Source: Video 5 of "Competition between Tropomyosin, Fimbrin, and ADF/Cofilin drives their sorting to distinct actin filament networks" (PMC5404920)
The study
The authors mix purified actin with purified fission yeast (S. pombe) actin binding proteins in a flow chamber, with no cells, and film them by multi-colour TIRF microscopy to test how tropomyosin Cdc8, fimbrin Fim1 and ADF/cofilin Adf1 affect each other on actin filaments. Fim1 is known as a filament crosslinking (bundling) protein and Adf1 as a filament severing protein.

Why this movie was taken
It examines Fim1 and Adf1 together, without Cdc8. The mix contains 1.5 µM muscle actin (15% Alexa 488-labelled), 500 nM Fim1 (Cy5-labelled) and 5 µM Adf1 (a TMR-labelled mutant made for labelling). Left panel: actin (green). Right panel, same field: Fim1 (red) and Adf1 (cyan) overlaid, so overlap looks whitish. The printed clock is in seconds, from 0 to 590; 119 frames, so about 5 s apart. The caption gives a scale bar of 5 µm and says arrowheads were added by the authors to mark sites of interest.

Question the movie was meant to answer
When Fim1 and Adf1 are both present, where does each sit on the actin, and what happens to the filaments and their arrangement over time?

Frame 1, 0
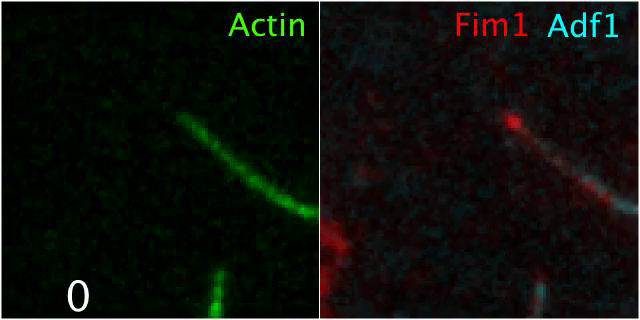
The system is actin rebuilt from purified parts. Actin monomers add mainly at the fast-growing barbed end of a filament, and the subunits behind then hydrolyse ATP and release phosphate. From other work, ADF/cofilins such as Adf1 prefer this older ADP-actin, bind cooperatively, twist the filament, and tend to sever it near boundaries between decorated and bare stretches. Fim1 has two actin-binding domains, so it can sit on one filament's side or crosslink two into a bundle. Without Cdc8, the experiment asks whether Fim1 and Adf1 exclude each other or share filaments, and whether severing limits bundling or feeds it with new ends and fragments.

Assembly is already under way: one long filament or thin bundle ends within the field, and a shorter one enters from the edge. Both proteins are bound, but unevenly. Fim1 is concentrated at the long filament's free end and in weaker patches along it, while Adf1 is strongest on the stretch farthest from that end and along the short filament. This fits Adf1 occupying older actin and Fim1 the newer tip, but one frame cannot show which end is growing. The Fim1 patch without matching actin is probably protein stuck to the glass. No severing or bundling can be judged yet.

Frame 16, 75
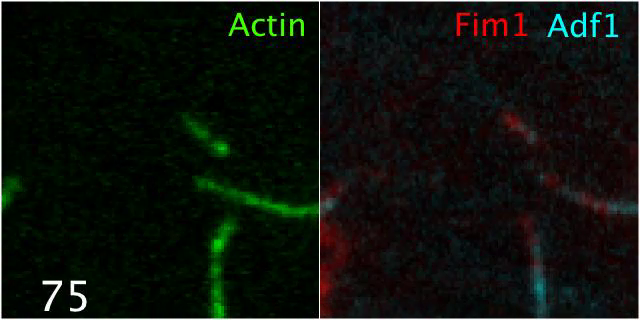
Adf1 has probably severed the long filament. It stays continuous to 55 s, opens a gap at 60 s near the site the authors marked, and by 65 s its pieces have separated. The break lies just behind the Fim1-rich end, where Fim1 falls off and Adf1 rises. The short fragment's cut end carries Adf1, which fits severing near a decoration boundary, although the optics cannot resolve the exact break. The short fragment stays in place, probably held to the surface, and its cut end brightens with actin by 75 s, so it may already be growing. The longer piece's new end swings freely toward the lower filament. They have not bundled.

The lower filament grows into the field at its tip, since actin speckles along it stay put while the tip advances; that tip is therefore probably the barbed end. Fim1 appears soon behind it and Adf1 later, as expected if Adf1 loads onto aged subunits. The long filament's original tip barely moved, so its Fim1 need not mark new growth, as I suggested earlier. Another filament carrying both proteins enters from the opposite side.

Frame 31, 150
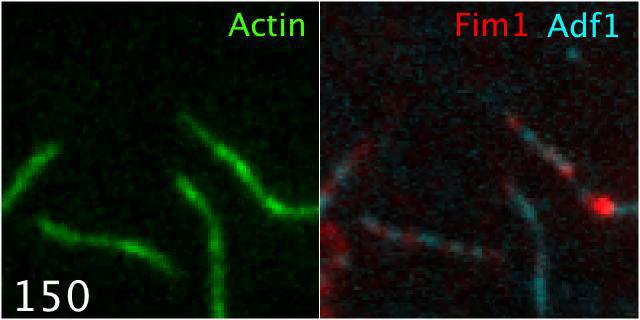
The severed pieces have come back together, and the cut starts a bundle. By 85 s the longer piece's loose end has swung back onto the anchored fragment, and the two stay joined through 150 s. Side-by-side overlap crosslinked by Fim1 fits better than end-to-end annealing, because actin beside the join becomes about twice as bright and this stretch lengthens steadily along the partner, about as fast as the lower filament's free tip. The fragment's cut end is therefore probably a barbed end growing along the longer piece, and its static outer tip the pointed end. Fim1 and Adf1 both remain on the overlap.

A separate filament arrives between 95 and 100 s carrying both proteins, then lengthens, apparently mostly at one end, probably its barbed end. On the lower filament, actin comes first, Fim1 rises next, and Adf1 mostly follows some 35–60 s after the tip has passed, often as Fim1 falls. This fits Adf1 loading onto aging subunits and displacing Fim1 from single filaments.

The intense Fim1 spot seen by 125 s lacks a matching actin increase, so it is probably an aggregate rather than dense bundling.

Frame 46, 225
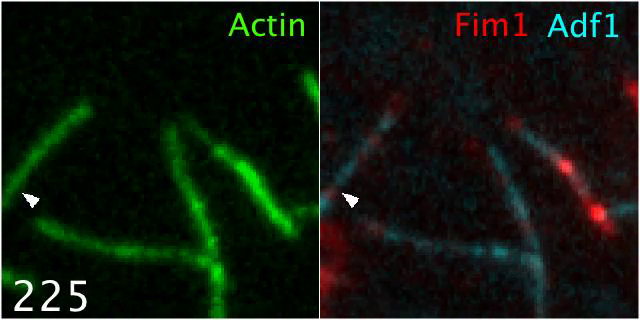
Adf1 has probably severed two more filaments, and the freed ends make new contacts while bundling continues. The central filament is still whole at 165 s at its marked, Adf1-rich bend but is in two by 170 s. The freed piece straightens, hangs beside the lower stump, then realigns with it by 205 s. Overlap or annealing could explain this; Fim1 is not enriched there, so crosslinking is unproven. The neighbouring filament grows into the same site, making a branched contact.

The earlier rejoined pair parts from its Adf1-coated tail near the marked bend between 195 and 205 s, where Fim1 gives way to Adf1. Bending strain may have helped. The second filament's growing end reaches this bend at about the same time, and the bundle's released end straightens and extends past the tail. Actin and Fim1 strengthen along it while Adf1 stays weak. On the edge filament and the neighbouring single filament, by contrast, Fim1 has declined since its early peak and Adf1 has risen. This suggests that bundling lets Fim1 stay, while Adf1 takes over single filaments.

The intense Fim1 spot shifts with the bundle, so it is attached to actin, even if aggregated. The filament newly marked at 225 s shows no clear break yet.

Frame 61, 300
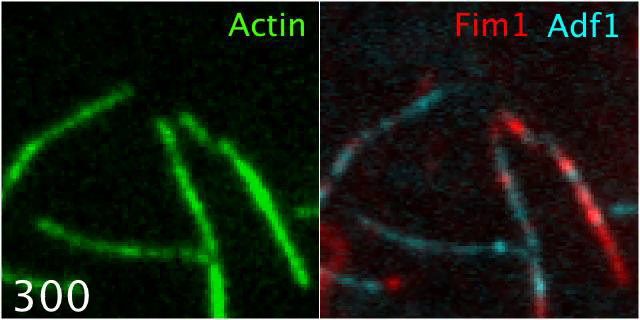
Adf1 severing is now handing filament pieces to the bundle. The edge filament breaks at its marked site by 230 s; the freed piece swings away, then realigns with its stump by 245 s. The central filament's tip touches the bundle's thin end by 230 s, and Fim1 concentrates at the contact. Between 250 and 255 s the central filament parts there, ending shorter and Adf1-coated. The bundle's end keeps about twice the actin it had before the contact, and its Fim1 stays high. Probably Adf1 cut the filament and Fim1 held its tip on the bundle; simple unbinding would not leave the extra actin behind. The cut end then appears to regrow.

The bundle also lengthens at its opposite end, where Fim1 dominates. By 285–300 s actin is nearly interrupted at the mark, a Fim1-poor stretch between Fim1-rich segments, suggesting that weakly crosslinked regions remain severable.

Below the branched contact, actin brightens and Fim1 appears from about 260 s, consistent with a second bundle, yet Adf1 persists there. The curved edge filament stays mostly Adf1-coated.

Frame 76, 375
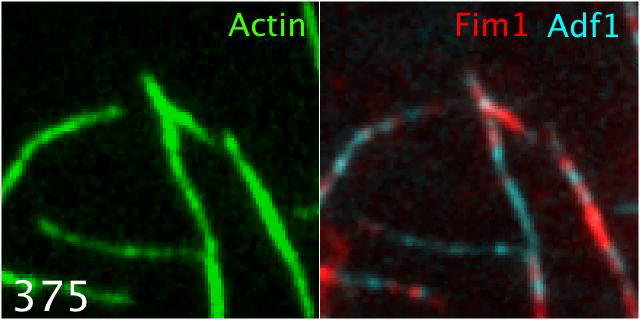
Severing and Fim1 crosslinking now pass filament pieces between partners. By 305 s the curved edge filament and the central filament join tip to tip into an arch. Both ends had been lengthening, so both are probably barbed ends; annealing joins barbed to pointed, so a short overlap held by Fim1 fits better, with Fim1 concentrated near the join. From other work, fission yeast fimbrin bundles both parallel and antiparallel filaments (PMC9478642). Adf1 coats the crest beside the join, and by 340 s the arch has broken near the marked crest. The edge filament is left shorter and the central one longer, now ending in an Adf1-coated piece beyond the Fim1 patch. The cut therefore fell on the edge filament's side and transferred a segment.

The straightened central filament meets the bundle's thin end by 345 s. Actin and Fim1 strengthen at the contact, consistent with crosslinking into a fork.

The bundle's nearly interrupted, Fim1-poor stretch visibly separates by 360 s. Its Fim1-rich piece stays on the central filament, as expected if Fim1 retains what Adf1 cuts loose. The main bundle keeps a Fim1-dominated core while its far end lengthens beyond the field, with more mixed Adf1 and Fim1 outside that core.

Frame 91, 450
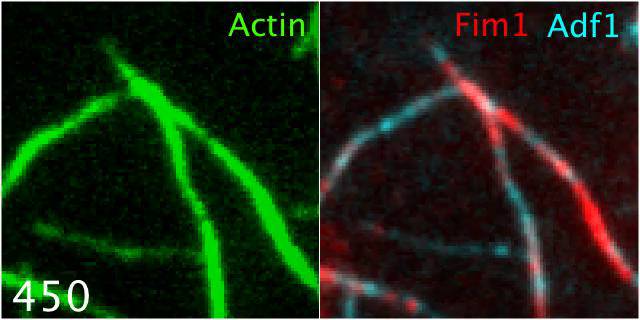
Fim1 crosslinking and filament regrowth now outpace Adf1 severing, and separate pieces merge into one connected network. The main bundle, parted at 375 s, is continuous again with its Fim1-rich piece by 380 s. The repaired stretch starts with mixed Fim1 and Adf1, then gains Fim1 through 450 s, as the Fim1-dominated core spreads toward it. Side-by-side overlap held by Fim1 is likely, though end-to-end annealing could have made the first link.

The central arm thickens from both ends, up from the second bundle below and down from the fork, and Fim1 rises along the lower arm together with that thicker actin. The thin stretch between stays Adf1-coated. This is the clearest sign yet that a second filament lets Fim1 in.

The edge filament's cut end, still largely Adf1-coated, lengthens until it holds contact with the fork's stem from about 425 s, so severing left an end that could still grow. By 440–450 s, actin thickens and Fim1 intensifies between this contact and the fork, suggesting growth or zippering along the stem. The stem's own tip also extends, with Adf1 at its far end at 450 s.

No clear new break appears in these connected filaments.

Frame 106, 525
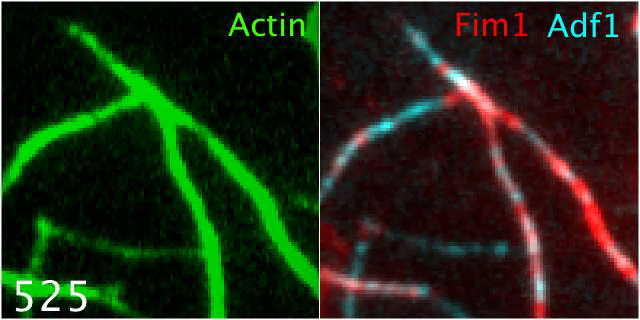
Fim1-held contacts are still breaking and re-forming, while bundling fills the last thin gap in the central arm. Its two thickened stretches meet by about 490–500 s, and Fim1 then rises over ground that Adf1 alone had coated, so by 525 s the arm carries Fim1 along its length with Adf1 still present.

The edge filament meets the stem until 470 s, shows a small gap by 475 s, and touches again around 495–500 s. Adf1 coats it up to the gap, while the stem thickens farther toward its tip. Adf1 may have cut it and left a short piece on the stem, though unbinding plus filament growth also fits. By 525 s Fim1 marks the renewed contact.

The stem's loose tip swings, then straightens and extends, largely Adf1-coated. Behind it, Adf1 now joins Fim1 on a stretch that was mostly Fim1 at 450 s, so sorting by bundling is incomplete. The main bundle stays Fim1-dominated, but its Adf1-rich neck beside the fork thins almost to a break around 455–480 s and then thickens again, as if cutting and refilling compete there.

Below, an Adf1-coated filament rising from the lower bundle reaches a thin filament's tip by 500 s; faint Fim1 at the corner suggests crosslinking.

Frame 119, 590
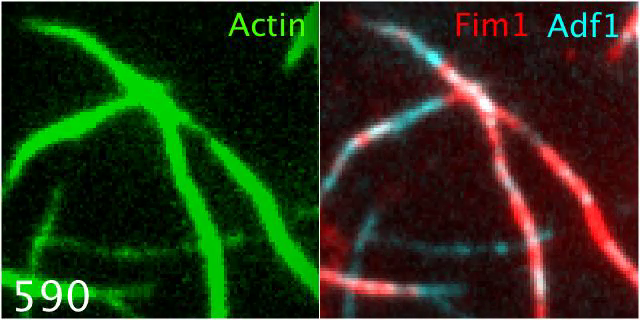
Fim1 bundling now spreads along filaments that had been mostly Adf1-coated, and the network ends connected. The central arm changes most: it is thick throughout, and Fim1 climbs until it dominates the middle, once nearly pure Adf1, while Adf1 remains in patches. The edge filament's thicker stretch also advances toward the fork, and by 590 s a second, thicker step follows, with Fim1 joining Adf1 there. Another filament is probably growing along it, giving Fim1 a partner to crosslink, yet the stretch ahead stays Adf1-rich although it too has thickened, so overlap alone does not ensure a Fim1 takeover. The stem's tip also lengthens, Adf1-coated behind a faint Fim1 signal at its end.

The lower bundle shows the sorting clearly: Fim1 strengthens where filaments lie together, and Adf1 covers the ends that splay apart.

Severing may persist: the main bundle's neck beside the fork thins again, nearly interrupted at 560 s, and stays thin. Adf1 may have cut some of its filaments while others hold.

The rising filament grows past the corner by 570 s as Fim1 there fades, so my suggested crosslink was probably a transient contact or simple crossing. The thin filament likewise extends across the central arm.

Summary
Actin filaments grow from purified monomers while Adf1 cuts them and Fim1 holds them together. At clock 0, both proteins already share filaments unevenly. On growing single filaments Fim1 tends to arrive first, and Adf1 follows as Fim1 fades. Adf1 has probably severed the first filament by 60 s, and its pieces rejoin by 85 s. The fragment's cut end then grows along its partner, starting the main bundle. More probable cuts follow at 165–170, 195–205, 225–230 and 250–255 s, often at Adf1-rich bends or where Fim1 gives way to Adf1. Freed pieces swing, realign and lengthen, so cutting leaves mobile ends that make new contacts. Fim1 becomes dominant on the main bundle by 225–300 s. Pieces then pass between partners: an arch forms by 305 s and breaks by 340 s, and a fork assembles by 345–350 s. The main bundle parts by 360 s and is repaired by 380 s. By 450 s, growth and crosslinking outpace visible breakage, and the network is connected. It keeps thickening to 590 s; Fim1 takes over the central arm as it doubles up, with Adf1 persisting on single filaments, splayed ends and some mixed stretches.

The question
The movie answers it partly. Localization is fairly clear: Adf1 comes to coat single filaments, while Fim1 is enriched where they overlap (300, 450 and 590 s), and on the central arm Fim1 advances with the thickening actin. In the companion movie of Adf1 without Fim1, Adf1 covers whole filaments, so Fim1 probably limits it on bundles here. The sorting is incomplete, because Fim1 also marks some single-filament tips, mixed stretches persist in bundles, and part of the thickened edge arm stays Adf1-rich. Rearrangement is also visible: filaments break (60, 170, 230, 255 and 340 s), pieces realign or transfer, and the sparse filaments of clock 0 become a bundled network by 590 s. The first cut visibly seeds a bundle, but the movie does not show that severing speeds bundling overall. In the companion movie of Fim1 with Cdc8 and no Adf1, filaments also bundle by growing past each other. There is no matched Fim1-only control, so light damage or pulling could explain some breaks. TIRF cannot separate co-binding from neighbouring filaments.

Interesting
1. Fim1 may keep what Adf1 cuts. At 250–255 s the central filament leaves its tip on the bundle, whose end keeps the added actin. At 340 s the central filament carries off an Adf1-coated piece beyond its Fim1 patch, and at 360 s a Fim1-rich piece stays on its partner. Confidence is moderate to high for transfer, moderate for Adf1 as the cutter. Labelling two filament populations differently would test transfer.

2. Fim1 reaches new actin before Adf1, then yields to it on single filaments but not in bundles. On the central filament Adf1 mostly follows the tip by 35–60 s, and the edge and neighbouring filaments show the same shift. Newer actin might be poor in Adf1 and leave room for Fim1. Confidence is moderate for the order and low for the cause; the first filament's Fim1-rich tip hardly grew and is probably a pointed end, so age does not explain it. Actin held in an ADP-Pi-like state with beryllium fluoride would test whether subunit age sets the pattern.

3. The thin Adf1-coated filament stays largely intact from 300 to 590 s. From other work, ADF/cofilins sever best at low density and bind stably at high density (PMC3924271), so a dense coat may protect it. Confidence is low, because one filament with little strain proves little and its coat looks patchy. Measuring severing against Adf1 coverage over a concentration series would test this.

